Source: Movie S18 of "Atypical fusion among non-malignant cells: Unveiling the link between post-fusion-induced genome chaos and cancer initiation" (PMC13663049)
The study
The authors co-culture two populations of the non-transformed human breast epithelial line M13SV1, one expressing H2B-GFP and one H2B-mCherry, and pick double-fluorescent, drug-resistant hybrid clones that arose by spontaneous cell fusion. They compare hybrids at early (4-6) and late (20-22) passages with unfused parental cells.

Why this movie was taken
It is one of a set of live recordings used to follow single hybrid cells and their progeny. Histone H2B marks chromatin: GFP is shown in green and mCherry in the orange channel, so nuclei with both look yellow to orange; grey is phase contrast. The look fits the Incucyte recordings (20x objective, one image every 15 min, up to 72 h), but the microscope, clone, passage and frame interval are not stated for this file. In those recordings cells were synchronised by double thymidine block and filmed from 6-8 h after release. Single panel; no clock or scale bar is visible in the frames supplied.

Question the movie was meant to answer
How does the followed hybrid cell behave over the recording, and if it divides, how does it do so and what are the resulting cells like?

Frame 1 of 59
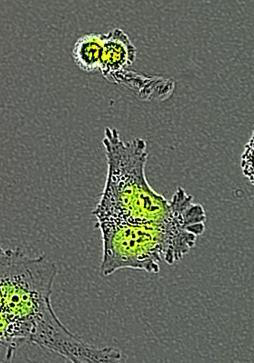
The central cell is a hybrid candidate in interphase that appears to hold two nuclei in one cytoplasm. Both carry H2B-GFP and H2B-mCherry, as expected if a fused cell's single cytoplasm supplies both histones to all its chromatin. Their signal is diffuse, with smooth outlines and dark gaps that are probably nucleoli, so the chromosomes are not condensed. Phase contrast shows granules and vesicles packed around and between the nuclei but no clear cell border, though two tightly apposed cells cannot be excluded. The cell is spread and adherent, with a broad ruffled lamella on one flank and a narrower protrusion at one end.

Two nuclei could persist from fusion or, more likely in a passaged clone, follow a division in which cytokinesis failed; this frame cannot tell. In other binucleate cells, both nuclei often enter mitosis together and their chromosomes mix on one spindle or on a multipolar one set by extra centrosomes. The recording tests whether this cell divides, into how many daughters, and with what nuclei.

Nearby, a compact, rounded double-positive pair trails a thin process; it may be finishing division or detaching. A flat neighbour, partly out of view, also seems to have more than one nucleus or a lobed one.

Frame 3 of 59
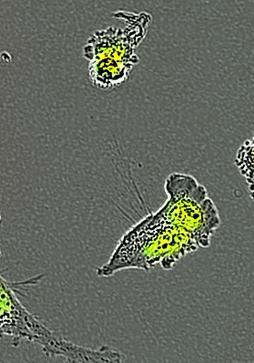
The binucleate cell has let go of one flank and polarised toward its lamella. Its long protrusion holds through the first step, then retracts within a single frame interval, leaving straight retraction fibres where adhesions still grip the substrate. One rear corner stays anchored and stretches into a tail. This sequence suggests actomyosin contraction breaking the rear adhesions, with actin-driven protrusion continuing at the ruffled front.

Both nuclei travel and turn together inside one continuous outline, close behind the front with the granular cytoplasm trailing, which strengthens the case for a single cell. They look smaller and brighter, probably because the less-spread cell lets them thicken. Dark nucleolus-like gaps persist and the lamella is still active, so this reads as migration rather than mitotic rounding.

The compact pair has not separated: it turns, ruffles and swings its shortening process around, so it is alive and motile, but its division status remains open. The flat neighbour is crawling out of view, also leaving fibres.

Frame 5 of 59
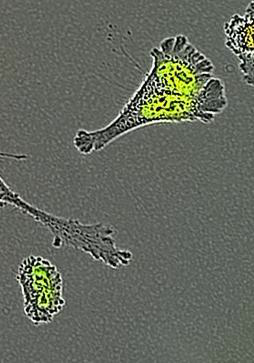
The binucleate cell stays in interphase and stretches into a two-ended shape instead of rounding for mitosis. The whole view has shifted between the last two frames, so its real travel is small when judged against its own retraction fibres. Its ruffled front advances modestly and fans out, while its tail lengthens the other way and its tip opens into a small ruffled foot. That corrects my earlier picture of a merely anchored rear: the tip is protruding too. The flanks between are smooth and concave, probably contractile actin pulled taut between the two adhesive ends. Abandoned fibres are breaking into beads.

Both nuclei stay paired behind the front and spread slightly, probably flattening with the cell. Their H2B signal remains uncondensed with dark gaps.

The compact pair has left view undivided. A newly visible compact cell carries mostly H2B-GFP, whereas one at the edge has relatively more H2B-mCherry, suggesting that histone ratios vary between cells.

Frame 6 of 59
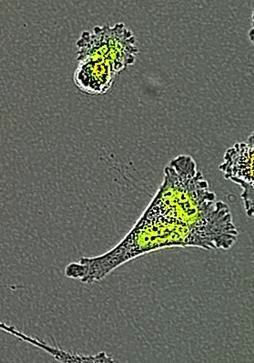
The binucleate cell is still in interphase and extends at both ends, a tug-of-war that stretches it without carrying it clearly one way. The field has shifted again, but judged against the beaded remnants of its old fibres, the tail foot has pushed outward about as far as the front. Its front is resolving into a narrow ruffled lobe and a broader lamella, probably competing sites of actin assembly, while the taut, concave flanks persist.

The nuclei have moved slightly apart, with granular cytoplasm more visible between them. This fits two separate nuclei rather than one lobed nucleus, probably shifting as the cell stretches. Their H2B remains diffuse around dark gaps, with no sign of chromosome condensation.

A compact pair is visible again, probably the earlier one. One part is spread and ruffling; the other is rounded and phase-bright. It looks relatively richer in H2B-mCherry, but the displayed balance also shifts with cell thickness, as it did when the binucleate cell contracted, so this need not be a real difference. The rounding could reflect weak adhesion, mitosis or damage; its chromatin is too obscured to decide.

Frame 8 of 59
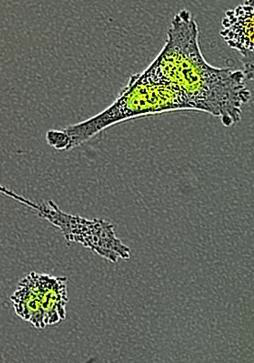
The binucleate cell, still in interphase, has divided its front between two leading lobes and become three-ended. The edge between the lobes stops ruffling, forms a cleft, then draws into a smooth concave arc. This probably reflects local loss of actin-driven protrusion, with contractile cables pulled taut between the remaining adhesive ends. One lobe narrows to a small ruffled tip, the other keeps a broad active lamella, and the tail thins behind its foot. Although the whole field jumps in the last step, the cell itself has lengthened by roughly 15% tip to tip, so the competition among its ends continues. A small new ruffle on the opposite flank shows that protrusion is not confined to the tips.

The nuclei stay paired and nearly touching, so their slight separation has not continued. Their H2B remains uncondensed around nucleolus-like gaps.

The jump also exposes the far end of a neighbour's process again, most likely the tail of the flat cell that crawled out of view earlier. It is granular and ruffled with no H2B signal, and tapers to a thread toward the cell's unseen nucleus, so that neighbour has become long and spindly.

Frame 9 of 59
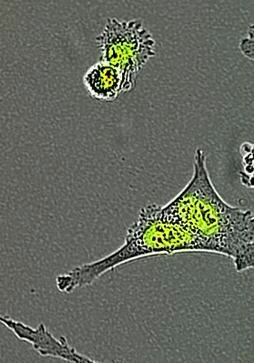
The binucleate cell, still in interphase, is rebalancing its three ends. Judged against fixed specks on the substrate, since the field has jumped again, the narrow lobe's tip stays put while its shaft thins to a spike and its ruffles disappear. This suggests fading actin protrusion while the tip adhesion still holds against contractile flanks. The small ruffle noted earlier has grown into a granular, ruffled patch on the flank beside the tail-side nucleus, and the tail foot creeps outward, so protrusion has been redistributed rather than lost. The broad lamella is partly out of view.

Both nuclei barely move, and their H2B stays uncondensed around dark gaps, with no sign of mitotic entry.

The compact pair is back in view, still joined; its rounded member has remained phase-bright without showing a metaphase plate, which weakens the mitosis reading. The spindly neighbour's thin process has filled out with granular, ruffling cytoplasm. At the edge, another neighbour's ruffled margin now looks beaded with round blebs, perhaps from contraction or injury.

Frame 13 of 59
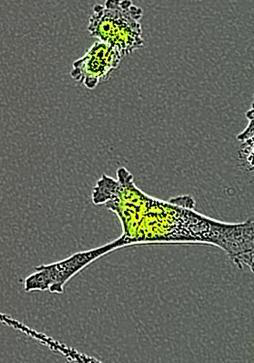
The binucleate cell, still in interphase, has lost one of its three ends and is shifting its polarity toward what I called its tail. The narrow spike's tip holds at first, then lets go within one frame interval, leaving straight retraction fibres and a taut flank. This supports the idea that contractile flanks outpulled an adhesion no longer backed by actin protrusion. The ruffled flank patch then grows into a two-pronged lobe, the old tail foot widens and advances past its earlier position, and a small new ruffle appears on the opposite shoulder.

Both nuclei swing into line as the spike collapses, then move toward the new lobe and press together, leaving granular cytoplasm on the lamella side. Their border is now hard to see, probably from crowding or overlap rather than nuclear fusion. Their H2B remains uncondensed.

In the compact pair, the rounded member flattens and ruffles, revealing an interphase-like nucleus. Its rounding was therefore probably weak adhesion, not mitosis or lethal damage. The spindly neighbour's process has thinned again.

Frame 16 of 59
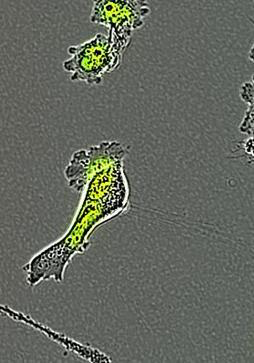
The binucleate cell, still in interphase, has completed its reversal of polarity: the broad lamella that once led becomes a tail and is lost. That arm first thins to a taut strand, then recoils within one frame interval, leaving fine retraction fibres and a rounded, granular bulge where it joined. This repeats the earlier spike's fate, probably actomyosin pull overcoming adhesions that protrusion no longer renews. Meanwhile the two-pronged lobe becomes a broad ruffled front, while the old tail foot stays spread, so the cell is again two-ended.

Both nuclei deform with the cell. One pushes into the new lobe before the recoil; afterwards the pair lies end to end, with one reaching the front and the other drawn out into the neck toward the foot. The brighter stretch between them may be overlap. Their H2B remains uncondensed, so this is squeezing, not chromosome segregation.

The compact pair moves apart but stays linked by a narrow bridge, each part with its own round interphase nucleus. This favours two cells, perhaps sisters.

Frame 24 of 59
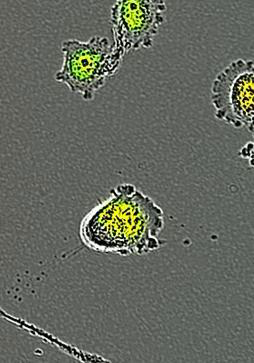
The binucleate cell, still apparently in interphase, goes through two more cycles of extension and recoil and ends compact, with one front. The broad ruffled front collapses first, in one frame interval, leaving a fan of retraction fibres, so the polarity reversal I called complete was short-lived. New lamellae then open at both ends and stretch the cell until the old foot lets go, leaving beaded remnants. Slow spreading followed by abrupt recoil again suggests contractility overcoming adhesion, now favouring the opposite front.

While stretched, the cell shows two distinct nuclei with granular cytoplasm between them, so their earlier merging was crowding or overlap, not nuclear fusion. After recoil they pile into one mass with no visible border. The smooth, phase-bright rear means a thicker cell, but the ruffled front persists and no chromosome plate is visible, so this is probably retraction; early prophase cannot be excluded.

The neighbouring pair stays linked, each cell with an interphase nucleus.

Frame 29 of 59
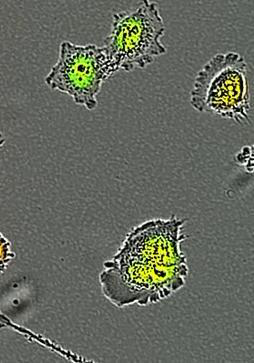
The binucleate cell is respreading rather than entering mitosis, so the compact shape was recoil, as I suspected, and prophase now looks unlikely. The bright halo of its thick, smooth rear fades step by step as the cell flattens. A ruffled lamella opens along the flank beside the old front, with a smaller protrusion at the opposite end, and the old rear fibre drops away. By the last frame the lamella has become a broad, smooth sheet edged with ruffles, probably built by branched actin assembly and held by new adhesions. Unlike the earlier stretch-and-snap cycles, the cell body advances gradually, by roughly half a cell length relative to its neighbours.

The nuclei crowd together at first, then reappear as two adjacent masses with a notch between them and granular cytoplasm to one side. Their H2B is uncondensed around prominent nucleolus-like gaps, so neither has divided or visibly fused.

The linked pair draws closer over a shortened bridge, while the mononucleate neighbour crawls behind a crescent-shaped lamella, trailing fibres.

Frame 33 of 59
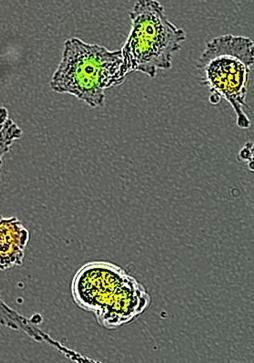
The binucleate cell has given up its new lamella and is now rounded up, either in another retraction or at the start of mitotic rounding. It first crawls toward the lamella, more than half a cell length relative to fixed specks, while its rear pulls in, leaves fibres and thickens into a smooth, phase-bright dome, as expected of contraction behind a protruding front. Within the last frame interval the lamella disappears. The thick body fills that side behind a smooth bright edge, and loose ruffles or blebs gather at the opposite end, so the cell's polarity has again flipped.

The two nuclei form one crowded mass that fills much of the body, and the large nucleolus-like gap seen just before is no longer distinct. That could mean chromatin condensing, or only thickness and defocus. No metaphase plate is visible, so mitotic entry, which I called unlikely, is open again.

The linked pair stays in interphase, and the mononucleate neighbour keeps its lamella while drawing out a knobbed tail.

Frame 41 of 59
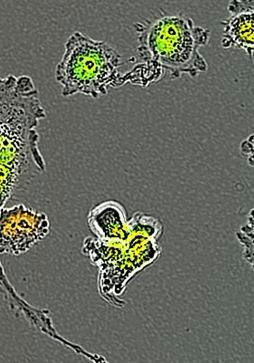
The binucleate cell has almost certainly entered mitosis and now seems to be attempting a multipolar cytokinesis. By the frame after the last note it was a smooth, phase-bright sphere, so that loss of the lamella was mitotic rounding, not another recoil. It stays spherical for about six frame intervals, unlike its earlier brief retractions. A loose strand, first seen beside the mononucleate neighbour's breaking tail and then free in the medium, drifts in and sticks to the sphere; it is probably a shed fragment, not a tether. H2B looks grainy across the sphere, with no separate nuclei or clear plate. Another recording of these hybrids shows the same grain in a cell that then splits in two, so thickness and defocus are enough to hide a plate and the grain says nothing about spindle geometry.

Within the last interval the sphere breaks into several lobes divided by deep clefts. H2B lies in at least two, possibly three, irregular masses near the junctions, while the rounded lobe facing the linked pair is largely H2B-poor at its tip. More than two spindle poles, probably from the extra centrosomes of two nuclei, could place several furrows. Mitotic slippage with violent blebbing remains possible; separate daughters are not yet established.

The linked pair pulls apart, both still in interphase, over a thinner, ropy connection that is probably the floppy process they have carried since the start.

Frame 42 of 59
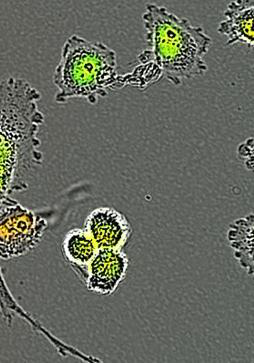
The hybrid cell now looks to have split three ways: within one frame interval its irregular lobes resolve into three rounded, phase-bright bodies meeting at a common centre, two large and one smaller. Each carries both H2B-GFP and H2B-mCherry, so chromatin has probably been shared among all three. This strongly favours tripolar cytokinesis over slippage with blebbing, since simple blebs would usually be chromatin-poor and short-lived. A spindle with three poles, perhaps from extra centrosomes, would place three furrows meeting in the middle, and could give unequal, aneuploid chromosome sets; the size difference hints at uneven partitioning but cannot measure it.

The granular extension has been pulled in, leaving a small H2B-poor cap on one large body. Signal at the junctions could include lagging chromatin, but the phase halo there makes this uncertain. Abscission is not shown, so the furrows could still regress.

The linked neighbours remain joined and in interphase.

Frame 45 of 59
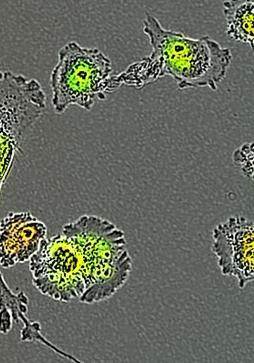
The hybrid cell's progeny are leaving mitosis and respreading, but the three-way split has not clearly held. Within one frame interval the three rounded bodies crowd into a two-lobed mass. This then loses its phase-bright rim and flattens behind a ruffled lamella around most of its edge, as expected when cortical tension falls and substrate adhesions reform.

A short seam with a notch opposite now suggests two territories. At least one furrow has therefore probably regressed, returning two chromatin sets to one cytoplasm, though a third daughter could lie on top, where H2B surrounds a dense granular patch. My tripolar cytokinesis reading thus needs softening: three furrows formed, but three lasting daughters are not shown.

H2B is spread through several poorly bounded areas with ring-like, possibly nucleolar gaps, consistent with decondensing chromatin in more than one nucleus. The count is unclear.

One linked neighbour briefly contracts, leaving fibres, then respreads, still bridged.

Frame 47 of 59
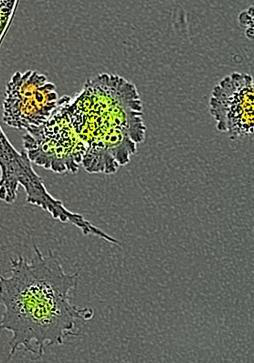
The hybrid's progeny keep spreading after mitosis, and the number of bodies is settling towards two rather than three. At first three territories reappear: one with its own new lamella, a larger one with a broad lamella, and a thick granular one wedged against the H2B-mCherry-rich neighbour. One interval later the granular territory is no longer distinct, and its place is taken by the larger body behind a taut, smooth edge. It has probably flattened into that body, by fusion through a regressed furrow or an incompletely cut bridge, though it could simply lie over or under it.

The two remaining lobes have separate ruffled fans divided by a deeper notch, with a phase-bright spot where they meet. This favours at least one surviving furrow, so a two-way outcome with one larger, possibly multinucleate daughter is plausible; abscission is not shown. H2B-GFP and H2B-mCherry fill both lobes, decondensed and without countable nuclei.

The neighbouring linked cells were still bridged before leaving view.

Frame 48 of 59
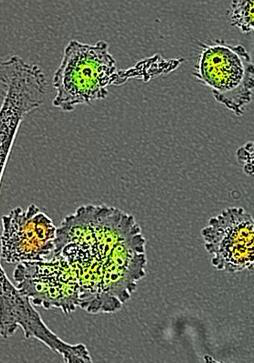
The hybrid's progeny now lie so tightly together that the border between them is hard to follow, leaving open whether one furrow still separates two daughters or all chromatin shares one cytoplasm. Allowing for a jump of the whole field, the deep notch between the two lobes shrinks to a shallow dent within one frame interval and their ruffled fans join into one almost continuous lamella. A short phase-bright seam still runs inward from the dent, however, so overlapping or closely apposed daughters fit as well as a failing furrow. The flank facing the H2B-mCherry-rich neighbour gives up its taut, smooth edge and opens its own lamella, as expected of contractile actin relaxing and protrusion restarting.

H2B, still decondensed, curves around an H2B-poor cluster of granules or vesicles, possibly an organelle zone. Many ring-like gaps suggest nucleoli or several small nuclei, but nuclei cannot be counted.

The linked neighbours, back in view, have separated. Their ropy connection now ends freely but stays on one cell, while the other has moved off and contracted. It was therefore probably that cell's process pressed against its partner, though a severed cytokinetic bridge is possible.

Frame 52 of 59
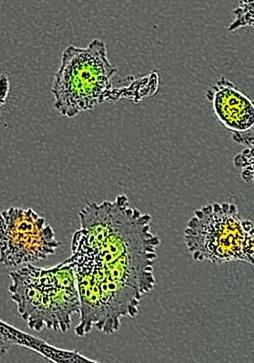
The hybrid's progeny are resolving into two unequal daughters, so one furrow survived beneath the nearly joined lamellae. The notch reopens first, the two ruffled margins separate, and by the last frame a sharp phase-bright border runs between the H2B areas almost to the granular zone. It is probably a cell-cell border made visible as each daughter spreads and pulls away. A taut concave strand still joins them at the inner end, possibly a remaining bridge, so abscission is not established.

The larger daughter fans out a broad lamella. Its H2B forms a crescent around the granular organelle zone, and dark lines now divide it into perhaps three nucleus-like domains with several nucleolus-like gaps. That favours a multinucleate cell, fitting a third furrow that regressed, though one lobed nucleus remains possible. The smaller daughter's decondensed H2B also surrounds granules, so its nuclear count is unclear.

The H2B-mCherry-rich neighbour loses contact with both.

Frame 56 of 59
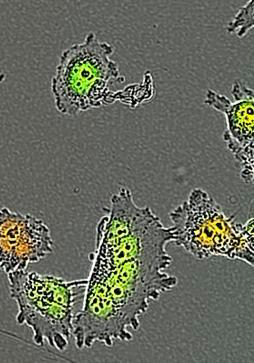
The hybrid's two unequal daughters are crawling apart, which confirms that one furrow survived. The phase-bright border between them first persists, then opens within about two frame intervals into a cell-free gap crossed by fine parallel fibres, probably retraction fibres or stretched cell-cell contacts. A thicker strand still joins their inner sides; it could be the cytokinetic bridge, so abscission remains unproven. Their outer lamellae also still nearly touch.

The larger daughter polarises away from its sister: its rear pulls from a concave curve into a straight, taut, phase-bright edge, as actomyosin tension would do, opposite a broad lamella. Its granular organelle zone is squeezed against that edge, while H2B straightens from a crescent into a row of three or perhaps four nucleus-like domains, strengthening the multinucleate reading. In projection its H2B covers about 2.4 times its sister's area, as expected if it took two of three chromatin shares. The smaller daughter contracts around one compact H2B area crossed by a dark line, so two nuclei are possible.

The larger daughter's front now meets a different neighbour, relatively rich in H2B-mCherry and itself joined to another cell; the smaller one again touches the more strongly H2B-mCherry-rich cell, with no sign of fusion.

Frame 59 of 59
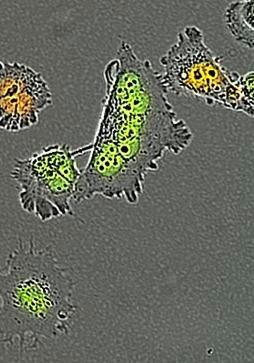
The hybrid's two daughters end the recording back in interphase, still tethered. The fine fibres between them vanish, while the thicker strand straightens under tension, as a cytokinetic bridge could. Their outer lamellae still touch, so abscission remains unproven.

The smaller daughter releases the H2B-mCherry-rich neighbour within one frame interval, recoils into a compact, bright-edged body, then respreads a ruffled fan. A straight dark line across its H2B is clear again at the end, making two nuclei more likely. The larger daughter keeps its taut rear, while its opposite lamella narrows to a ruffled lobe. Its H2B resolves into three or four rounded domains with crisp nucleoli, supporting a multinucleate cell over one lobed nucleus, and covers about 2.7 times its sister's area.

Overall, one apparently binucleate hybrid rounded, furrowed three ways and left two unequal daughters. The simplest explanation is multipolar mitosis with one failed furrow; incomplete multipolar mitoses produce binucleate daughters in other human cells [PMC5355243]. Early re-fusion of two of the three bodies is an alternative, and spindle poles and ploidy were never visible. Neither daughter dies or divides again within the recording.

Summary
The followed hybrid cell carries H2B-GFP and H2B-mCherry in two apparent nuclei. Through frame 32 it looks to be in interphase and migrates by repeated cycles: lamellae spread at competing ends, then one end recoils abruptly, leaving retraction fibres. This fits actin protrusion opposed by actomyosin contraction, though neither was labelled. The cell rounds up around frames 33-34 and stays spherical for about six intervals, roughly 1.5 h if frames are 15 min apart, which this file does not state. It deforms into lobes at frame 41 and forms three chromatin-bearing bodies at frame 42.

By frame 43 these crowd into a two-lobed mass, which respreads by frame 45, so probably one furrow regressed. The border between the two lobes is hard to follow at frame 48, is clear by frame 52, and two unequal daughters pull apart by frame 56. At frame 59 both are in interphase, flat and motile: the larger has three or four nucleus-like domains and about 2.7 times the H2B area, the smaller perhaps two domains. A strand still joins them.

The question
The movie answers the question partly. The hybrid migrates, enters mitosis once and most likely attempts a three-way cytokinesis (frames 41-42). It leaves two unequal daughters rather than three (frames 52-59), most simply because one furrow failed; in bronchial epithelial and mesothelial cells, incomplete multipolar mitoses are a known source of binucleate cells [PMC5355243]. Re-fusion of two bodies is an alternative: another recording of these hybrids shows two separated daughters merging. The larger daughter is probably multinucleate, the smaller possibly binucleate, and both survive to the end without dividing again. Spindle poles, a metaphase plate and chromosome segregation were never resolved, so multipolar mitosis is inferred from the furrows. Complete abscission, ploidy and long-term daughter fate are not shown. The fusion itself precedes the recording, and one cell cannot show how common this outcome is.

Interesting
1. The daughters together show perhaps five or six nucleus-like domains after only three visible bodies. Scattered chromosomes may have been re-enveloped in groups, or there were more than three poles. Confidence is low to moderate, since lobed nuclei could look similar. Lamin and centrosome labelling with confocal imaging, plus chromosome painting, would test this.

2. The daughters end tethered by a strand, and two interphase neighbours stay linked by a ropy process until they part between frames 46 and 48, leaving it hanging from one cell. Delayed abscission, perhaps from chromatin trapped in bridges, could explain the daughters' strand; the neighbours' link may be only one cell's process touching the other. Confidence is low: no birth of the pair was seen, and the strands could be adhesions. Labelling midbodies, ESCRT-III and bridge DNA, or cutting the strand with a laser, would separate these possibilities.

3. H2B-GFP to H2B-mCherry balance varies between neighbours, and the two linked neighbours, perhaps sisters, drift apart in balance during the recording. This could mean unequal expression or loss of a transgene-bearing chromosome. The followed lineage gives no such evidence: its displayed mCherry-to-GFP ratio is about 0.7 when spread at frame 1, 0.88 when compact at frame 24 and 0.62-0.66 when spread at frame 59, so it mainly follows cell shape. Confidence is moderate for differences between cells and low for the neighbours' drift, since thickness and display saturation alter these values. Raw two-channel quantification and FISH for both transgenes would help.

